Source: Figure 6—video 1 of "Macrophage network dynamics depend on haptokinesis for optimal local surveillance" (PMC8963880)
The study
The authors use primary mouse bone marrow-derived macrophages in 3D matrigel, and mouse tissues, to test how the shape and movement of single cells, including integrin-mediated adhesion, affect how a macrophage population samples its surroundings and clears particles and dead cells.

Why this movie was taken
It belongs to the bead-sampling experiments comparing integrin mutants with controls. Only Itgb1-/- macrophages (lacking β1 integrins) are shown, embedded in matrigel with 3 µm fluorescent beads carrying phosphatidylserine, an 'eat-me' signal. Macrophages are unstained and seen in grey phase contrast; bead fluorescence is shown in red. After a title card there is one narrow upright panel, a close-up of a small area. Imaged on an Incucyte S3 (20× objective) every 15 min; the label reads "Time lapse 19 hours". No scale bar or running clock is visible in the frames supplied.

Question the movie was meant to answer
How do macrophages without β1 integrins move and change shape in a 3D matrix, and which beads, if any, do they take up?

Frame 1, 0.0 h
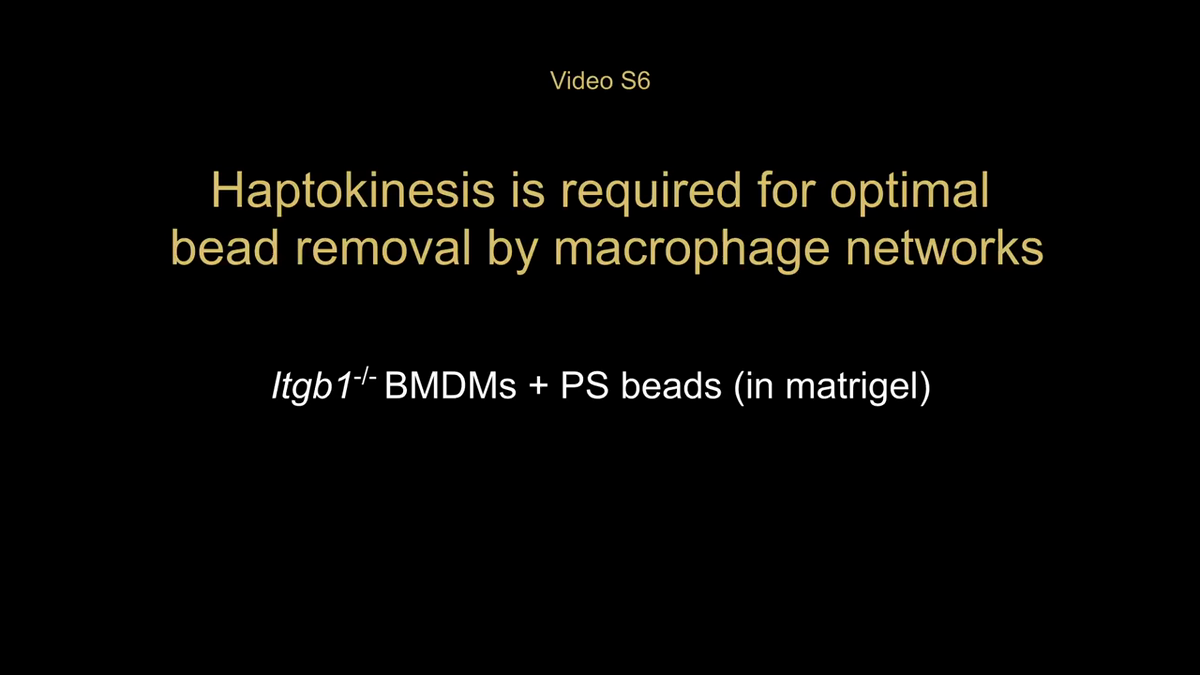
The system is a population of primary mouse macrophages embedded in matrigel, a laminin- and collagen IV-rich gel, among 3 µm beads carrying phosphatidylserine. The gel should hold beads this size nearly still, so a macrophage must reach a bead by crawling or extending a protrusion.

In other work, β1 integrins pair with α subunits to bind laminins and collagens, and talin and kindlin couple them to actin. That grip lets a protrusion anchor, pull and carry the cell body forward, which is haptokinesis. Macrophages recognise phosphatidylserine through other receptors, including MerTK and Axl via bridging proteins, and αv integrins via MFG-E8; Rac-driven actin then wraps the particle. Losing β1 could therefore limit search while leaving engulfment itself largely intact. The mutants might round up and rely on actomyosin contractility and short protrusions, clearing only beads within reach, though a direct uptake defect is also possible.

The state of the cells cannot yet be judged, because this frame is a title card naming Itgb1-/- macrophages, beads and matrigel. Its statement that haptokinesis is required for optimal bead removal is the authors' conclusion. With no control panel here, the movie can show what mutants do, but cannot alone measure the deficit.

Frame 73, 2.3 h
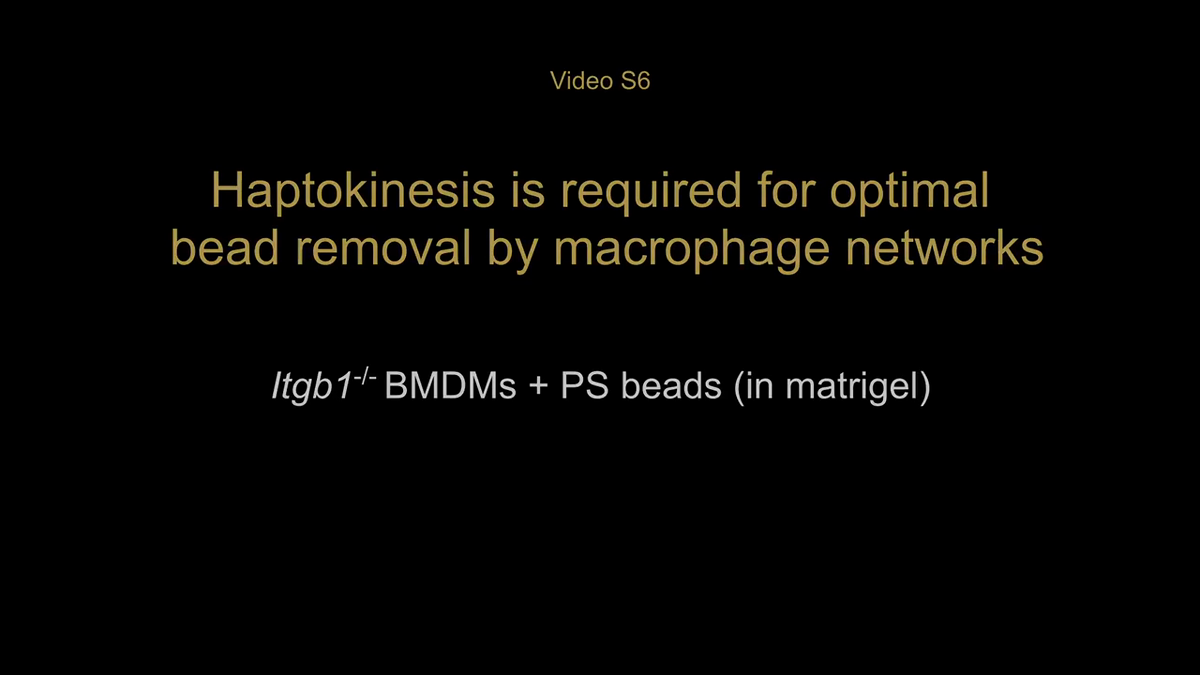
The macrophages and beads are still out of view, so nothing can be said yet about how cells lacking β1 integrin move, change shape or take up beads. The title card is only fading, which carries no biological information. The 2.3 h label is worked out from frame number and so counts title frames. It probably does not mean that the cells spent two hours in the gel unseen, and the first cell images should be read as the start of the observed record, not as a state reached after 2.3 h of bead sampling.

That matters for what comes next: any bead already touching or inside a macrophage when the cells first appear could have been met during embedding, by chance. Only a bead that starts apart from a cell and is later contacted and carried with it would show active capture by these mutants.

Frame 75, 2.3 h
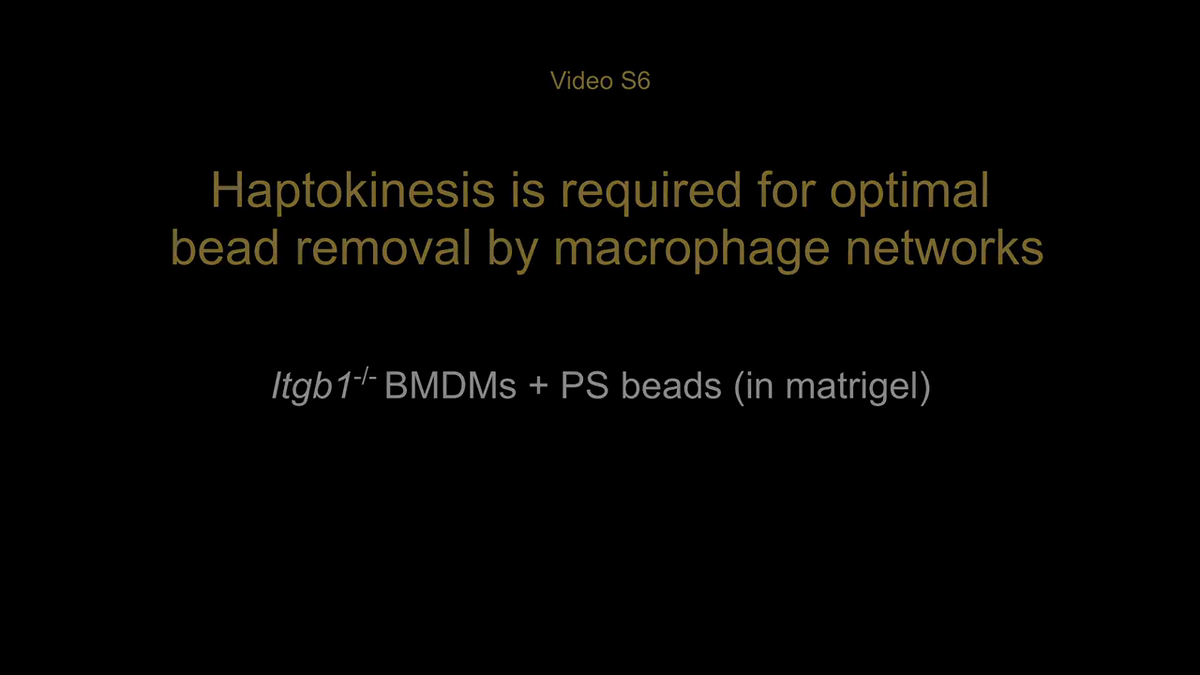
The Itgb1-/- macrophages and their phosphatidylserine beads are still not in view, because the title card is only fading further. This interval therefore says nothing about how the cells move, change shape or take up beads, and the expectation of rounded cells with a short reach remains untested.

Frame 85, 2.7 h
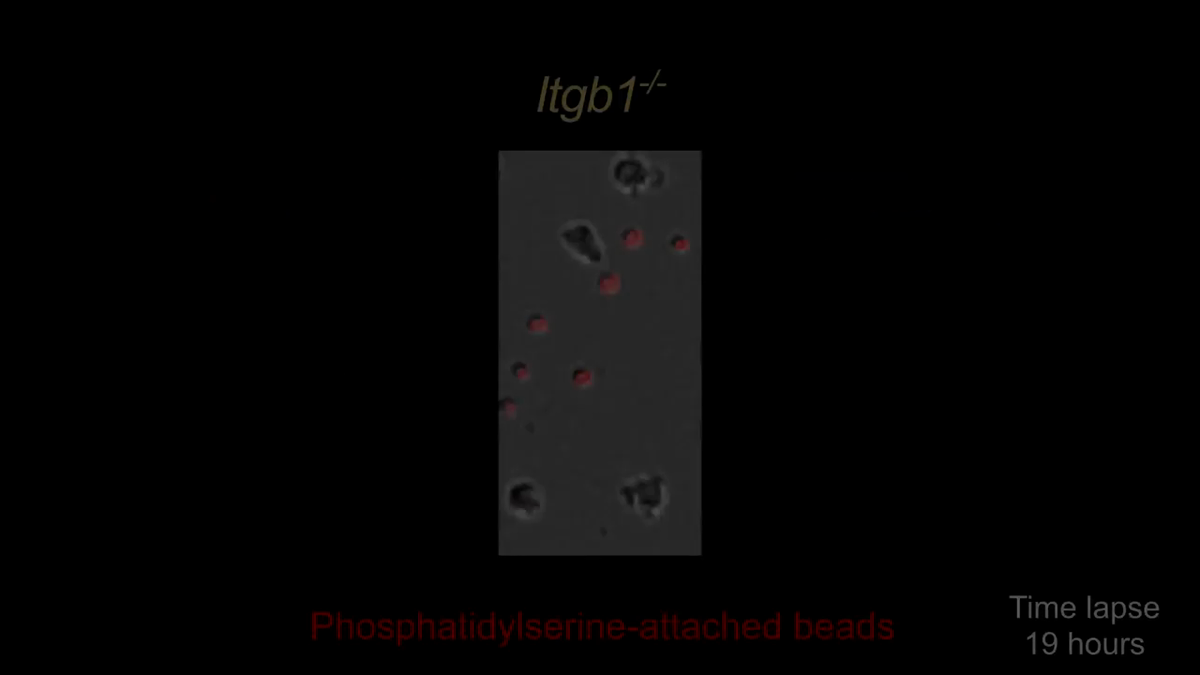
The Itgb1-/- macrophages begin the record compact and separate, without long branches, and none of the seven phosphatidylserine beads in view is inside a cell. This gives a clean baseline, because any bead later carried by a macrophage must have been captured during the movie.

Losing β1 has not made the cells uniformly round. One of the lower pair is nearly round, the other is lobed, and the macrophage among the upper beads is wedge-shaped, its narrow end less than a bead's width from the nearest bead. Actin and myosin can probably still shape the cortex without β1 anchorage, perhaps helped by β2 or αv integrins. Whether that wedge is a leading end or a passive shape cannot be told from one time point, and compactness alone may reflect recent embedding.

Each bead's fluorescence sits slightly off its dark body, probably a channel offset, so contact is better judged from the phase image.

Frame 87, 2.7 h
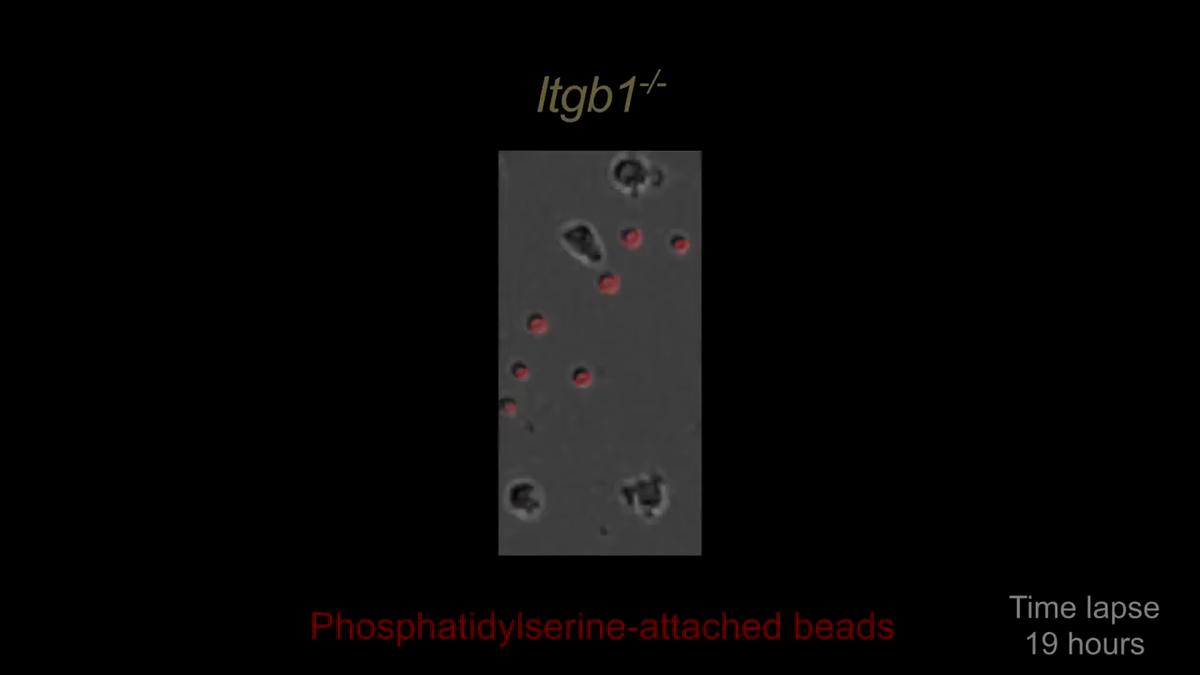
The Itgb1-/- macrophages have not visibly moved or changed shape, and all seven phosphatidylserine beads hold their places. Cells and beads brighten together as the movie fades in, so the stronger bead signal does not report binding or uptake. This is probably the same starting time point, so the stillness cannot be taken as a motility defect.

The clearer view strengthens the baseline: none of the four macrophages contains bead fluorescence, and the wedge-shaped cell still stops just short of the bead beyond its narrow end. That bead is the best test of short-range capture, since a modest protrusion could reach it without the cell body having to crawl. The uppermost macrophage has a small, non-fluorescent round body at its side, which is more likely a bleb or cell fragment than a captured bead.

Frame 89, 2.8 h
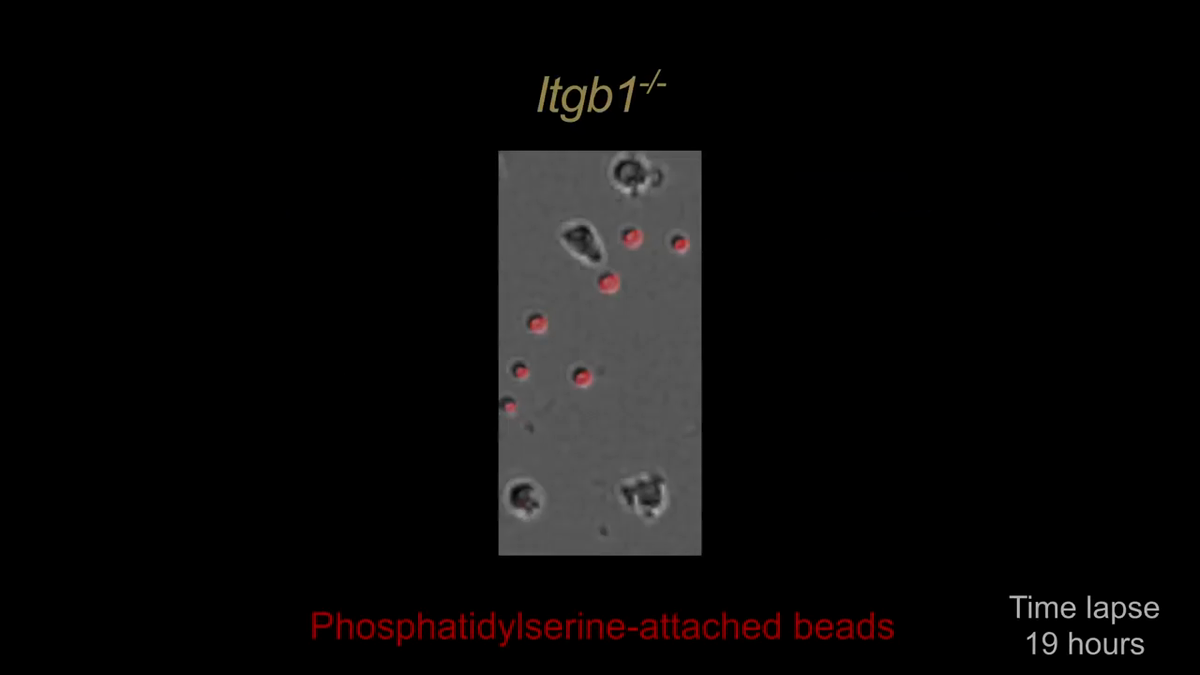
The Itgb1-/- macrophages and all seven phosphatidylserine beads keep the same shapes and positions while the picture is still fading in, so this is probably the first time point again and says nothing about motility. The wedge-shaped macrophage still has not visibly reached the bead beyond its narrow end.

The brighter view does qualify the earlier statement that no macrophage contains bead fluorescence: the round cell of the lower pair has a faint signal in the bead channel over its dark interior. It is far weaker than any free bead, and no distinct bead outline is visible there. Autofluorescence from lysosomes, which is common in macrophages, is a likely source, though bead-derived material or a bead out of focus cannot be excluded. Because the signal is present from the start, it should not be counted later as capture during the movie.

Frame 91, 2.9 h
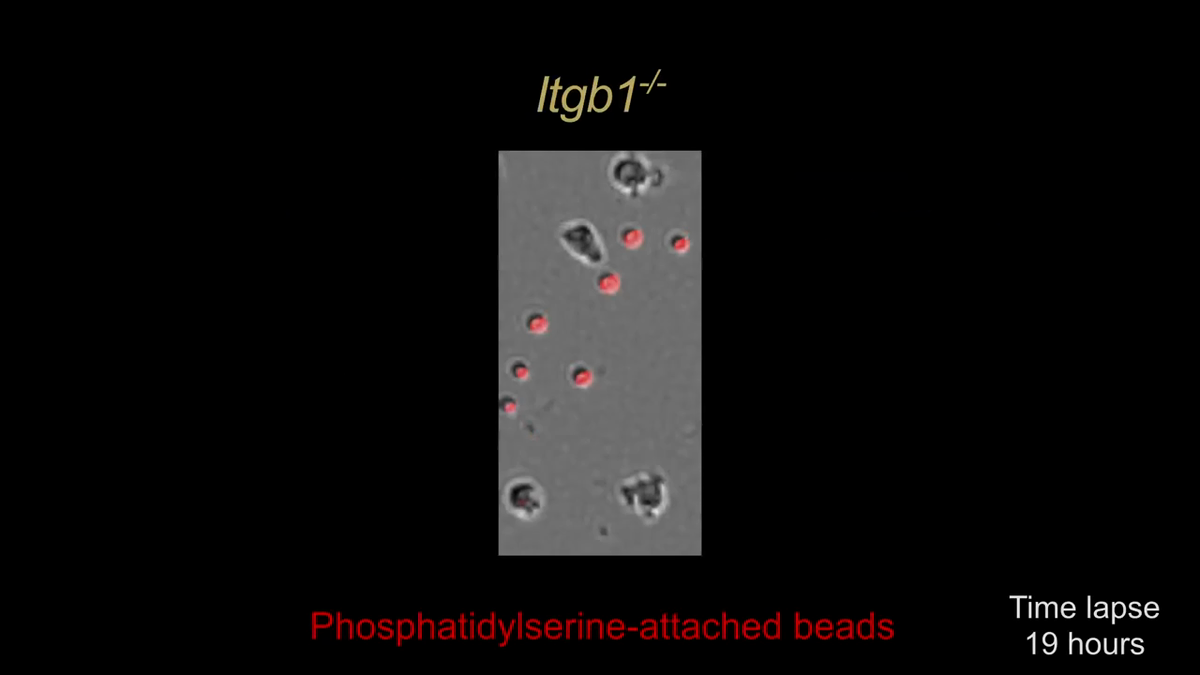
The Itgb1-/- macrophages have not visibly moved, changed shape or contacted a new bead: all four cells keep their outlines, and all seven phosphatidylserine beads stay in place. Because the picture is still brightening, this is probably the same starting time point, so the stillness says nothing yet about how cells lacking β1 integrin migrate.

The faint bead-channel signal inside the round macrophage of the lower pair persists without gaining a bead-like outline. That fits the earlier reading of autofluorescence or bead-derived material, and does not suggest uptake under way. The wedge-shaped macrophage still ends just short of its nearest bead, so the test of short-range capture remains open.

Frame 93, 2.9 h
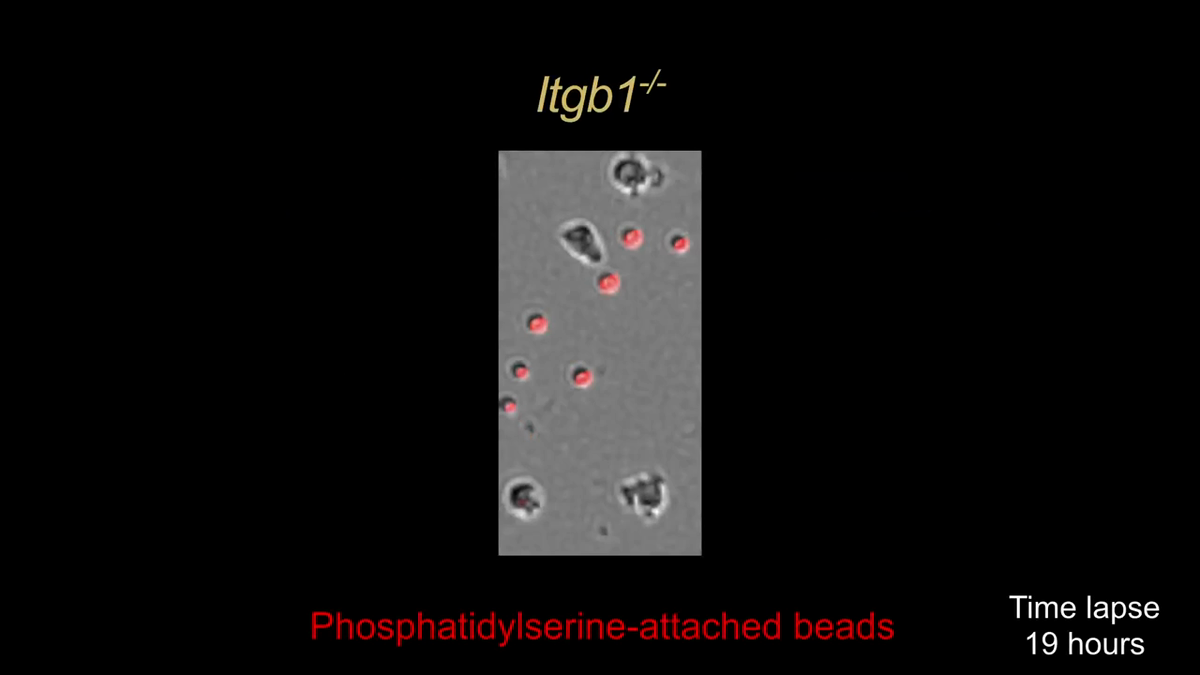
The Itgb1-/- macrophages did not visibly move, change shape or touch a new bead, and all seven phosphatidylserine beads stay where they were. Even the ragged edge of the lobed lower cell and the small body beside the uppermost macrophage are unchanged. Blebs and ruffles usually remodel within minutes, so identical fine outlines suggest the same starting time point is still being held as the last of the fade-in completes, and not that the cells' cortex is inactive without β1 integrin.

The starting state is therefore unchanged: four compact, separate macrophages, with the wedge-shaped cell still just short of its nearest bead and only the faint, shapeless bead-channel signal inside the round lower cell. How these mutants search the gel remains untested.

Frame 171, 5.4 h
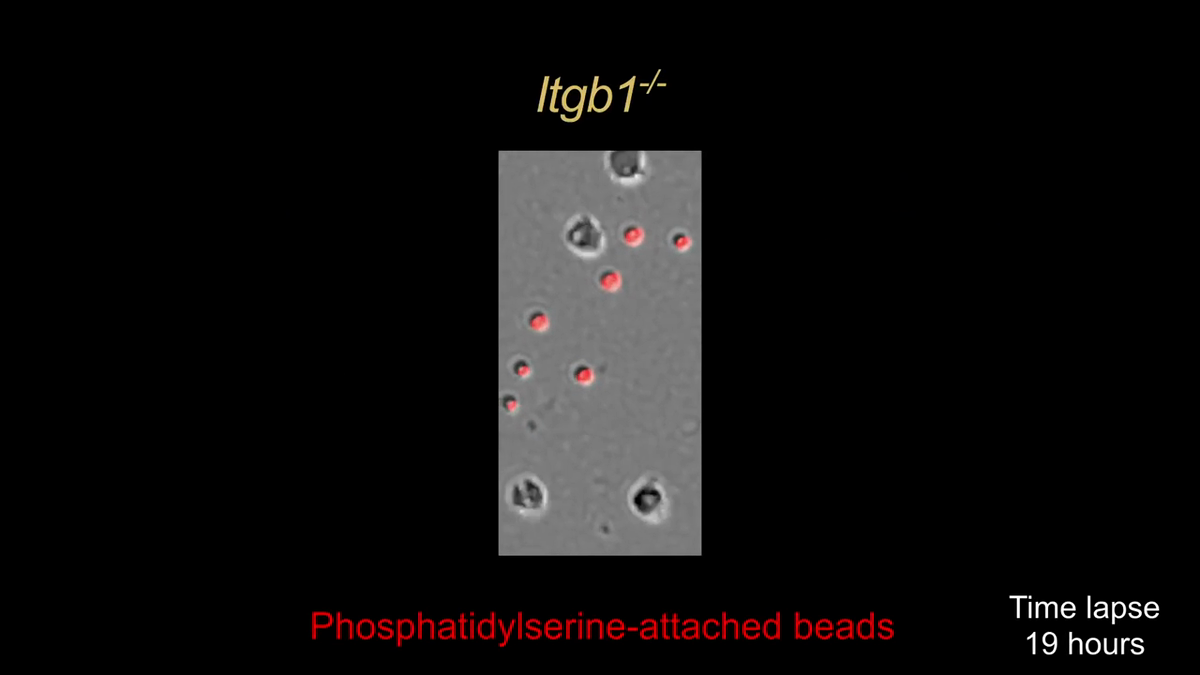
The Itgb1-/- macrophages are now clearly active, but they spend that activity changing shape almost on the spot. The wedge-shaped cell rounds up, then pushes a short, ragged extension toward the bead below it and withdraws it by 5.4 h. That bead stays in register with its neighbours, so even if the tip touched it, which cannot be resolved, the cell neither pulled nor engulfed it. The lobed lower macrophage likewise puts out and loses projections in changing directions before rounding, while the uppermost cell shifts a fraction of its diameter away from the beads.

Remodelling this quick implies that actin assembly, and probably actomyosin contraction, still work without β1, although neither is labelled here. The protrusions may fail to anchor to matrix ligands and so collapse before traction can move the body, though no control is shown here. All seven beads remain free.

The small body beside the uppermost macrophage was probably a protrusion or bleb, not a fragment, since it joins the cell as an arm and then disappears.

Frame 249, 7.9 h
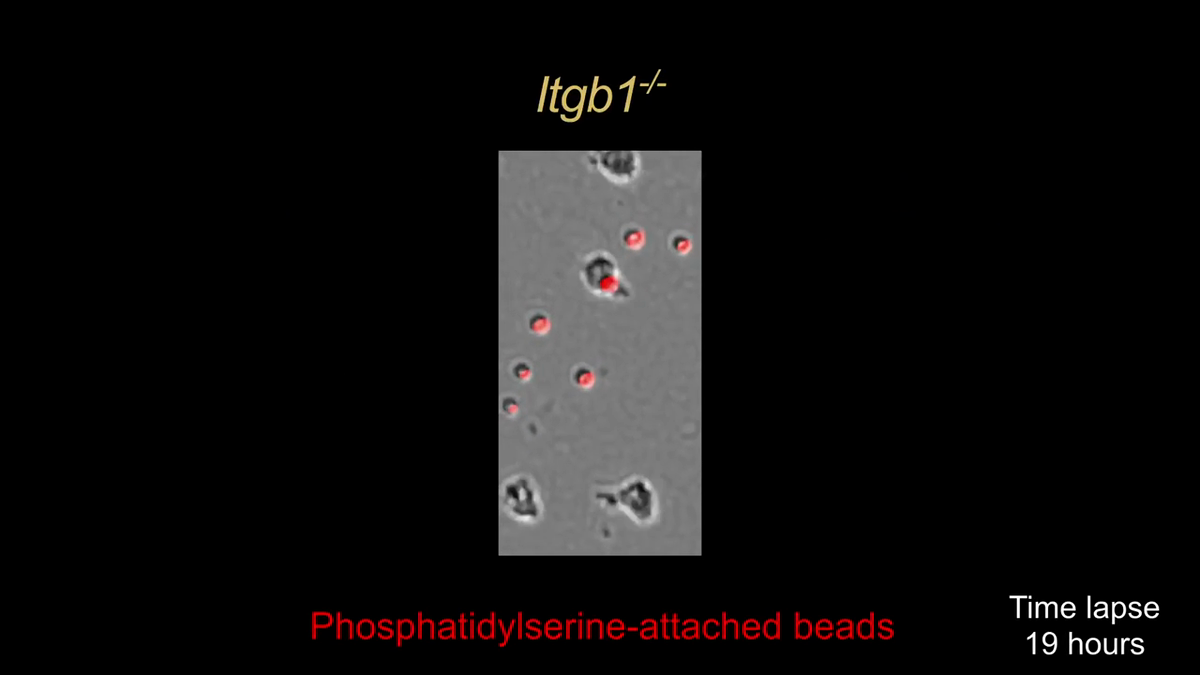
The wedge-shaped Itgb1-/- macrophage now captures and probably engulfs a phosphatidylserine bead, the one below it that it had earlier failed to take. It first elongates and shifts about one cell diameter away, and is back in the next image, 15 min later. It then rounds up, and at 6.9 h a short protrusion touches the bead without moving it. One image later the bead has shifted and lies within the cell's outline, and by 7.3 h it has been hauled about one bead diameter toward the body while its neighbours hold still. At 7.7 h it swings out again, beyond its original place, with part of the cell around it. Movement both ways with the cell argues against simple overlap in depth, though full internalisation cannot be proven in projection.

Phosphatidylserine recognition and actin-driven wrapping therefore probably work without β1, as expected if MerTK, Axl or αv integrins mediate uptake; contact to displacement takes no more than about 15 min. This cell can also translocate, but it reversed direction, perhaps by weakly anchored, contractility-driven movement. The other macrophages keep reshaping nearby, the lower right one extending a branched-looking protrusion, and six beads remain free.

